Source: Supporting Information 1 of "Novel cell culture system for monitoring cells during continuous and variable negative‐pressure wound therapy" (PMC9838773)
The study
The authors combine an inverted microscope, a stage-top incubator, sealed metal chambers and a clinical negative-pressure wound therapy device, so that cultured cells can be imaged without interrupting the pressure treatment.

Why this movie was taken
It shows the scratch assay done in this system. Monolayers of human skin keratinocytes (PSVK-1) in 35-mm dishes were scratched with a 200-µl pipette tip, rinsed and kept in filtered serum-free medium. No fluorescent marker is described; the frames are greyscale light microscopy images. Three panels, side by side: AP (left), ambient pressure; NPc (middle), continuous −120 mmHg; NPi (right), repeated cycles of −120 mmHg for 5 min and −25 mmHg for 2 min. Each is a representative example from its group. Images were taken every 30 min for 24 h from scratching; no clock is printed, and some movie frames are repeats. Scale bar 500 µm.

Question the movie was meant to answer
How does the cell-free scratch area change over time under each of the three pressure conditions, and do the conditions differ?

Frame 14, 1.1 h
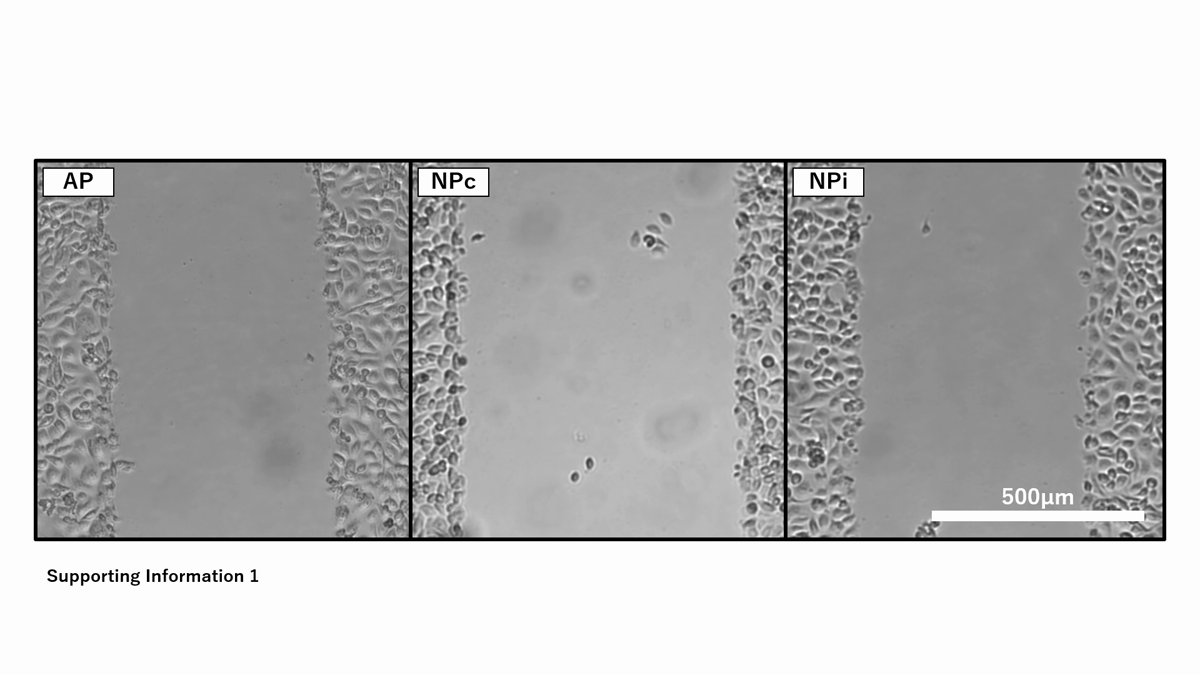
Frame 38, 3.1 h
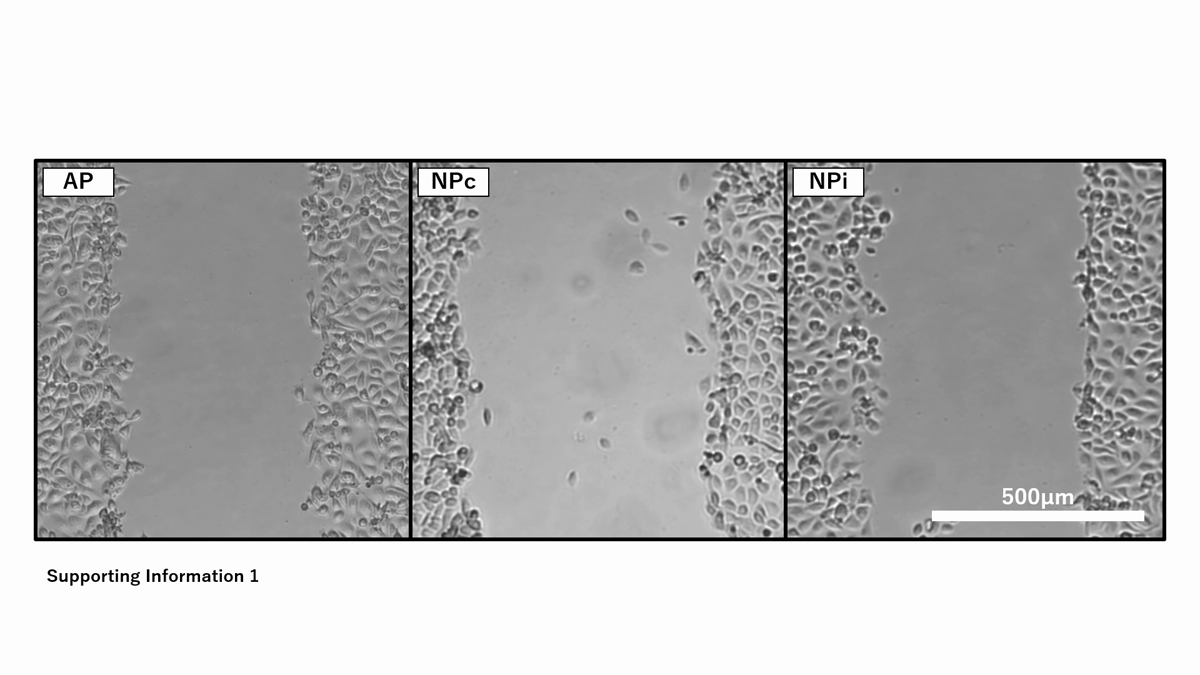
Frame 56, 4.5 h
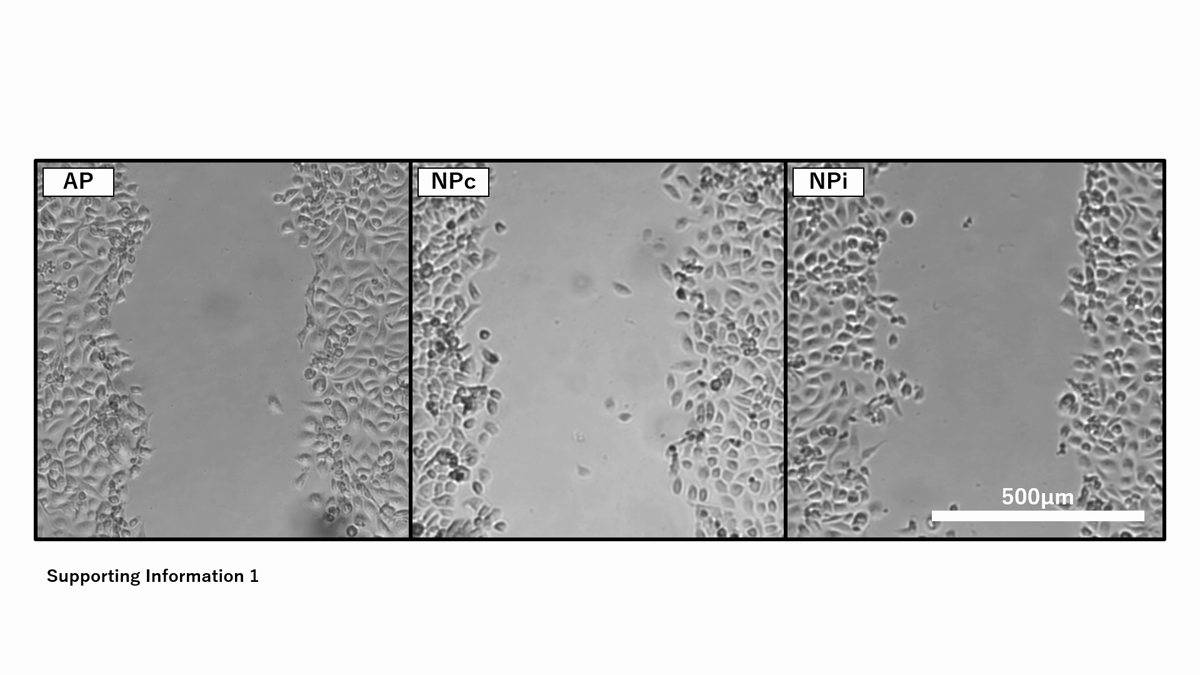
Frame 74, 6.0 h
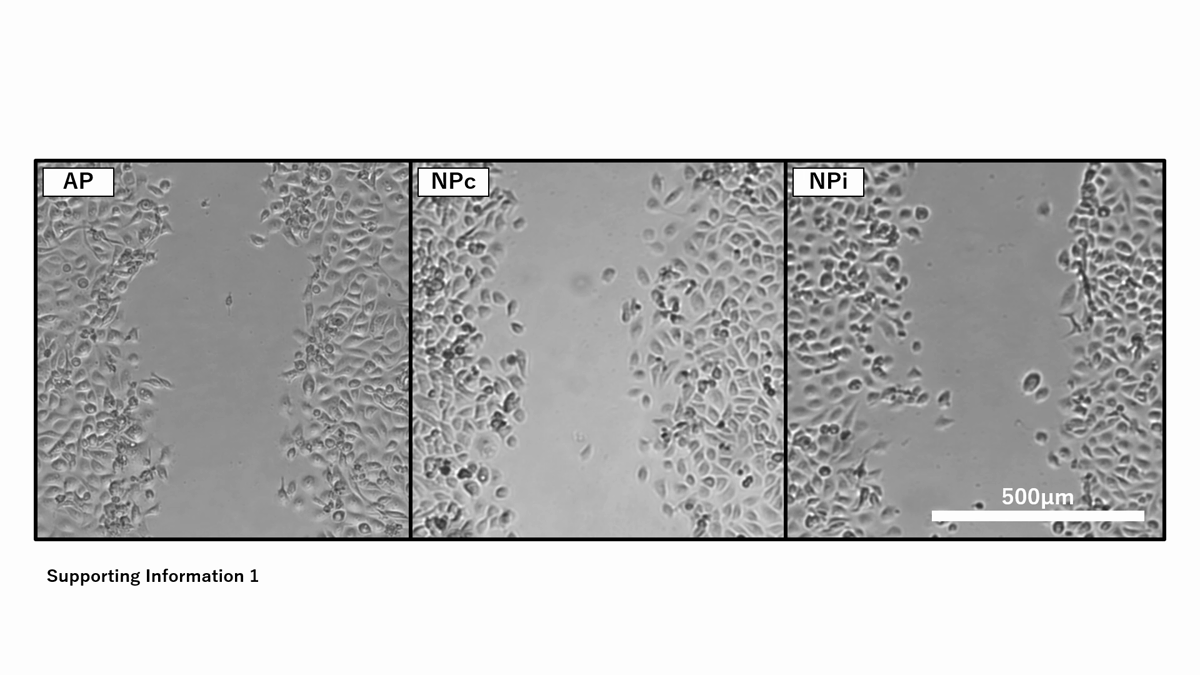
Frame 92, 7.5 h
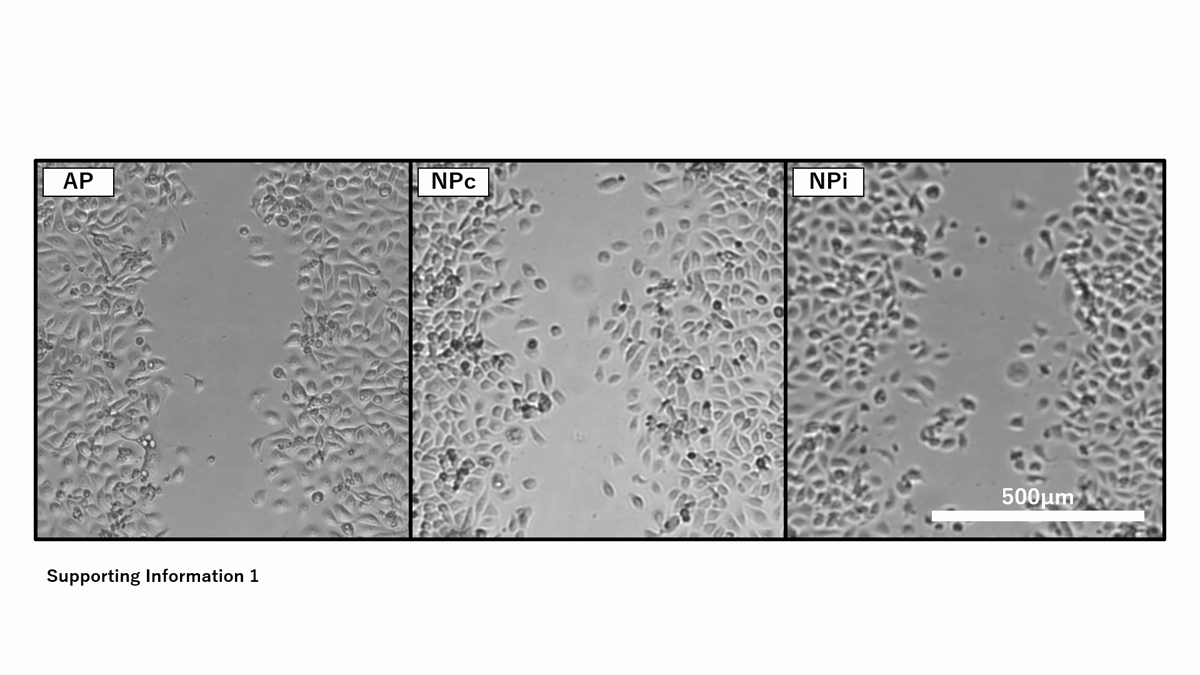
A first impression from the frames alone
NPi's recurring defocus follows the pressure cycle, sampled stroboscopically. Seen: NPi cells turn bold, rounded and haloed across the whole field at about 4.0, 7.5, 14.5, 18.0 and 21.5 h, and probably 0.5 h. They do so again at about 12.5, 19.5 and 23.0 h, and more weakly at 16.0 h. This assumes labels such as 19.9 h show the held 19.5 h image. Images between these times are mostly sharp, and NPc shows no matching change. Within each series the events are 3.5 h apart or a multiple of it. Arithmetic from the background: a 7-min cycle (5 + 2 min) sampled every 30 min shifts by 2 min per image and repeats every 7 images, or 3.5 h. The two series sit at image numbers 1 and 4 modulo 7, whose cycle phases differ by only 1 min. Both therefore fit inside one 2-min window, as expected if the blurred images were taken during the -25 mmHg phase. Inference: the dish or chamber flexes with pressure and shifts focus. A rapid, reversible change in cell height is less likely but not excluded. The notes treat the blur as irregular focus change. If this reading holds, the blur is a hidden pressure clock. It would let frames be sorted by phase, and it warns that NPi area measurements may carry a 3.5-h artefact. The expected blur at 2.0, 5.5, 9.0 and 11.0 h could not be confirmed from these sheets.

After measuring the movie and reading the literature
Recurring blur keeps time with the suction pump
In the one dish shown under on-off suction, the picture goes out of focus in 14 of 49 images, exactly the timing expected if the 2-minute low-suction phase of a 7-minute pump cycle shifts the focus, most likely a technical effect and not a change in the cells.

What cannot be tested comes first: there is no pressure log or timestamp for this run, no focus series and no second NPi movie. The claim concerns one imaged position of one dish.

That dish is a keratinocyte monolayer under cyclic suction, photographed every half hour. The first reader saw its cells turn bold and haloed at intervals and proposed that the camera samples the pump cycle like a stroboscope. The pixels bear out the timing. The movie has 49 distinct images. In NPi, 14 of 14 images numbered 1 or 4 modulo 7 are blurred and 35 of 35 others are not. The four events predicted but not visible to the reader are all there. Sharpness in AP, and in NPc under constant suction, has no such period. Blurred images gain coarse contrast and lose fine detail, as defocus does, over the whole field.

Folded on the programmed 7-minute cycle, the blur occupies two adjacent minutes of seven, the duty of the low-suction phase. The paper's pressure trace has the same shape and repeat. Cycle length is fixed to 6.994-7.005 min near the set value, but other aliases also fit, so the match rests on the known programme.

What moves is inferred. The dish spans an open hole on a silicone sheet, so flexing or seating movement is plausible; a meniscus or thermal effect is not excluded. Cyclic pressure of similar size changes cell volume in other cells (PMC9251841), so a cell response had to be considered. The one clear stationary mark in the cell-free gap softens along with the cells, favouring a focus shift. The wider check is weaker: only 5 of 27 stationary spots, two of them parts of that mark, blurred in both test images. The first image, presumably near ambient pressure, is the sharpest, which a simple pressure rule does not predict.

The warning about biased wound area is not supported: my segmentation shows no consistent deviation, and the published NPi curve has no visible ripple.

All four figures and the text are silent on focus. Pressure-induced focus change is known in other chambers (PMC6104828, PMC9165817). This is therefore a new case of a known technical effect. It suggests that pump and camera kept step for 24 h in this run, and cautions against reading the bold, rounded look of these 14 images as cell rounding.

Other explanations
1. Irregular focus drift or operator refocusing: 14/14 against 35/35 split rules it out. <1%.
2. Video encoding or blended frames: all panels change on the same frames, only NPi blurs, and low-frequency power rises. <1%.
3. Reversible cell rounding or height change as main cause: about 7%. For: cyclic 100 mbar changes cell volume within seconds in other cells (PMC9251841), and this swing is about 127 mbar; most faint stationary spots did not blur measurably. Against: defocus-type spectrum over 9 of 9 regions; the one clear acellular mark softens with the cells. A small cell response on top is not excluded.
4. Meniscus or light-path change, or thermal movement from air let in: about 8%. For: slight dimming at the same phases. Against slow thermal drift: recovery by the next sampled minute. Not separable from flexing here.
5. Another periodic disturbance (e.g. a heater): about 2-3%. It would have to spare AP and NPc and match period and duty by chance.

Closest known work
Nearest: PMC6104828 (opened, passages): pressurising a live-imaging chamber was expected to distort the windows and required refocusing. Same: chamber pressure shifts focus. Differs: 100 bar, not cyclic, no aliasing.
PMC9165817 (opened, passages): vacuum-driven cell stretcher whose substrate moves in z, causing focal-plane drift reduced by a hinge. Differs: elastic membrane made to deform.
PMC9251841 (opened, passages): cyclic 100 mbar changes cell volume; the biological rival, in other cells under positive pressure.
PMC3430294 (opened, passages): high-pressure bacterial chamber; no focus-shift statement in those passages.
PMC9838773: source paper, opened; silent on focus.
Left as new: only that sparse sampling turns the pump cycle into a 3.5-h blur pattern in this setup. No such report turned up in six searches.

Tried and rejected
Wound-area artefact: not supported. Texture-based NPi gap area deviated by +0.15 or -0.42 percentage points on average at 7 blurred images up to 11.5 h, mixed sign, similar to AP (+0.33, +0.32) and to 3 sharp images. This is my segmentation, not NIS-Elements, so a small bias is not excluded.
Measurements against or uninformative: 22 of 27 stationary spots did not pass the blur criterion; of the 5 that did, two are marginal and the one at x=1042 may be contaminated by a passing dark body. The AP list from that call was cut off, so it gives no control count. Edge slope of dark debris showed no 7-image pattern, but object number changed with contrast. A debris clump was lower at k=1, 4 and 8 but not clearly at k=11 (-1.83 against -1.84 and -1.97 at k=12 and 13). The first automatic mark landed on a changing object.
Lateral shift of 0.3-0.4 px at blurred phases is close to scatter; not relied on.
AP contrast (sd) gave period-7 p=0.003 among nine panel-measure tests, an effect of about 0.16 grey level with no sharpness change; unexplained, probably chance or slight coupling in the shared layout.

